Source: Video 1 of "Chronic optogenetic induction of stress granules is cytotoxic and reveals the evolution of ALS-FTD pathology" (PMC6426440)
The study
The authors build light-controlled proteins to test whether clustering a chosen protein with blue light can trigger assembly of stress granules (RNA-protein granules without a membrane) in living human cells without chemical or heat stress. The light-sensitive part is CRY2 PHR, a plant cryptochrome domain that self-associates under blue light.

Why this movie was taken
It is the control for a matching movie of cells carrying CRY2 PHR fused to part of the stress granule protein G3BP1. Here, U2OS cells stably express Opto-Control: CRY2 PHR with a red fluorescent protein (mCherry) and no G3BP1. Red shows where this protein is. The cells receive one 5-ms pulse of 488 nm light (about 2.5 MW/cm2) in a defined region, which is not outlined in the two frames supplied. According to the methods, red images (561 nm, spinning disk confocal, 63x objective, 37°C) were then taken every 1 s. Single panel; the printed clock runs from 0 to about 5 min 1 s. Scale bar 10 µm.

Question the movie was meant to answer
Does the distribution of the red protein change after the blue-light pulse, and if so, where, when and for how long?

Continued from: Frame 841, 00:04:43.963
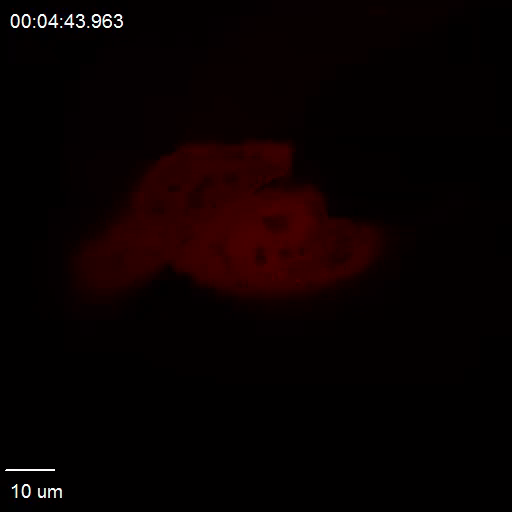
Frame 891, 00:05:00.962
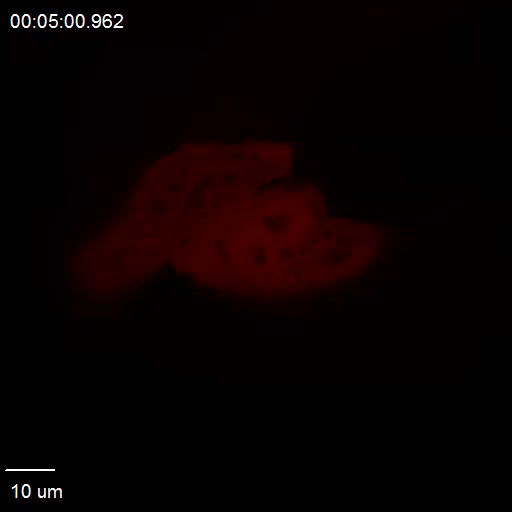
Opto-Control ends the recording dispersed through both cells, nearly five minutes after the pulse, and the beads around the largest nucleolus have not returned. Most CRY2 PHR has probably reverted to its dark state. A speck below the nucleoli flickers near the cell margin to the end, about 3 µm from where the earlier one sat. It could be a mobile assembly, fusion protein in a vesicle, or a second structure, but it neither grows nor gains lasting neighbours.

The redistribution seen here therefore had three parts. One end of the lower cell lost mCherry signal and regained only about two thirds of it, best explained by bleaching and diffusion. Small, probably nuclear clusters formed within seconds in both cells, lost about half their contrast by around one and a half minutes, and were near the pre-pulse level by 3 min 24 s. The nucleoli excluded the fusion more strongly after the pulse and, in the lower cell, relaxed as the clusters faded. Without G3BP1, the light-sensitive domain sustains no stress-granule-like assembly in the cytoplasm, although small oligomers could remain hidden.

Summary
Opto-Control is a light-sensitive domain, CRY2 PHR, fused to mCherry. Blue light makes CRY2 PHR self-associate; the activated flavin state of isolated CRY2 decays with a half-life of three to four minutes (PMC4924484). At 0–4 s the fusion was dispersed through both cells and excluded from probable nucleoli. The clock then skips to 9 s, probably for the pulse. By then one end of the lower cell, about 12 µm across, had lost three quarters of its signal, best explained by mCherry bleaching. It recovered to nearly half by 15 s and about 60% by 43 s, then crept to about two thirds by 5 min.

Puncta appeared around the nucleoli of both cells by 9 s, weaker in the neighbour, and the larger nucleoli became more depleted. The puncta neither grew markedly nor fused. The neighbour's were weak by 1 min 24 s. The lower cell's lost about half their contrast by around 1.5 min and were near the pre-pulse level by 3 min 24 s, as CRY2 PHR reversion would predict. The fusion remained mostly dispersed throughout. The gap between the cells also closed between about 1 min and 2 min 24 s, with no sign that light caused it.

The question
Yes, locally and mostly transiently. One end of the lower cell loses signal by 9 s and only partly refills. Small, probably nuclear clusters form by 9 s in both cells, are clearest from about 15 to 60 s and are gone by about 3 min 24 s. Nucleolar exclusion deepens with them and, in the lower cell, relaxes with them.

No sustained cytoplasmic granules form. In the matching Opto-G3BP1 movie, granules fill the cytoplasm, including cells with no bleached spot, grow over about a minute and largely vanish by 4–5 min. That supports a need for G3BP1 and shows that light acts beyond the target. The pulse region and time are inferred, compression blurs exact cluster lifetimes, and there is no stress granule marker or unpulsed cell.

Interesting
1. The puncta surround nucleoli, and the nucleoli lose signal at the same time in both cells. CRY2 PHR oligomers may be too large to enter nucleoli, or nuclear crowding, chromatin or RNA may trap them nearby; a CRY2 variant clusters at nuclear speckles in other work (PMC5482817). Moderately sure of the location and timing, unsure of the cause. Test with DNA, nucleolar and speckle markers, and a light-insensitive CRY2 mutant.

2. The zone around the nucleoli stays about 10% brighter than the cytoplasm after the pulse, having been about equal before it. The nuclear envelope may slow exchange of this roughly 80 kDa fusion, preserving unbleached protein inside. Fairly likely. Test by bleaching nucleus or cytoplasm separately, with a nuclear envelope marker and an mCherry-only control.

3. Below the nucleoli, small specks recur from about 1 min 50 s, one staying near one site from about 3 min 22 s to 4 min 40 s. They could be mobile assemblies or protein in vesicles. Low confidence. Test with uncompressed z-stacks, lysosome and stress granule markers, and bleaching of the speck alone.

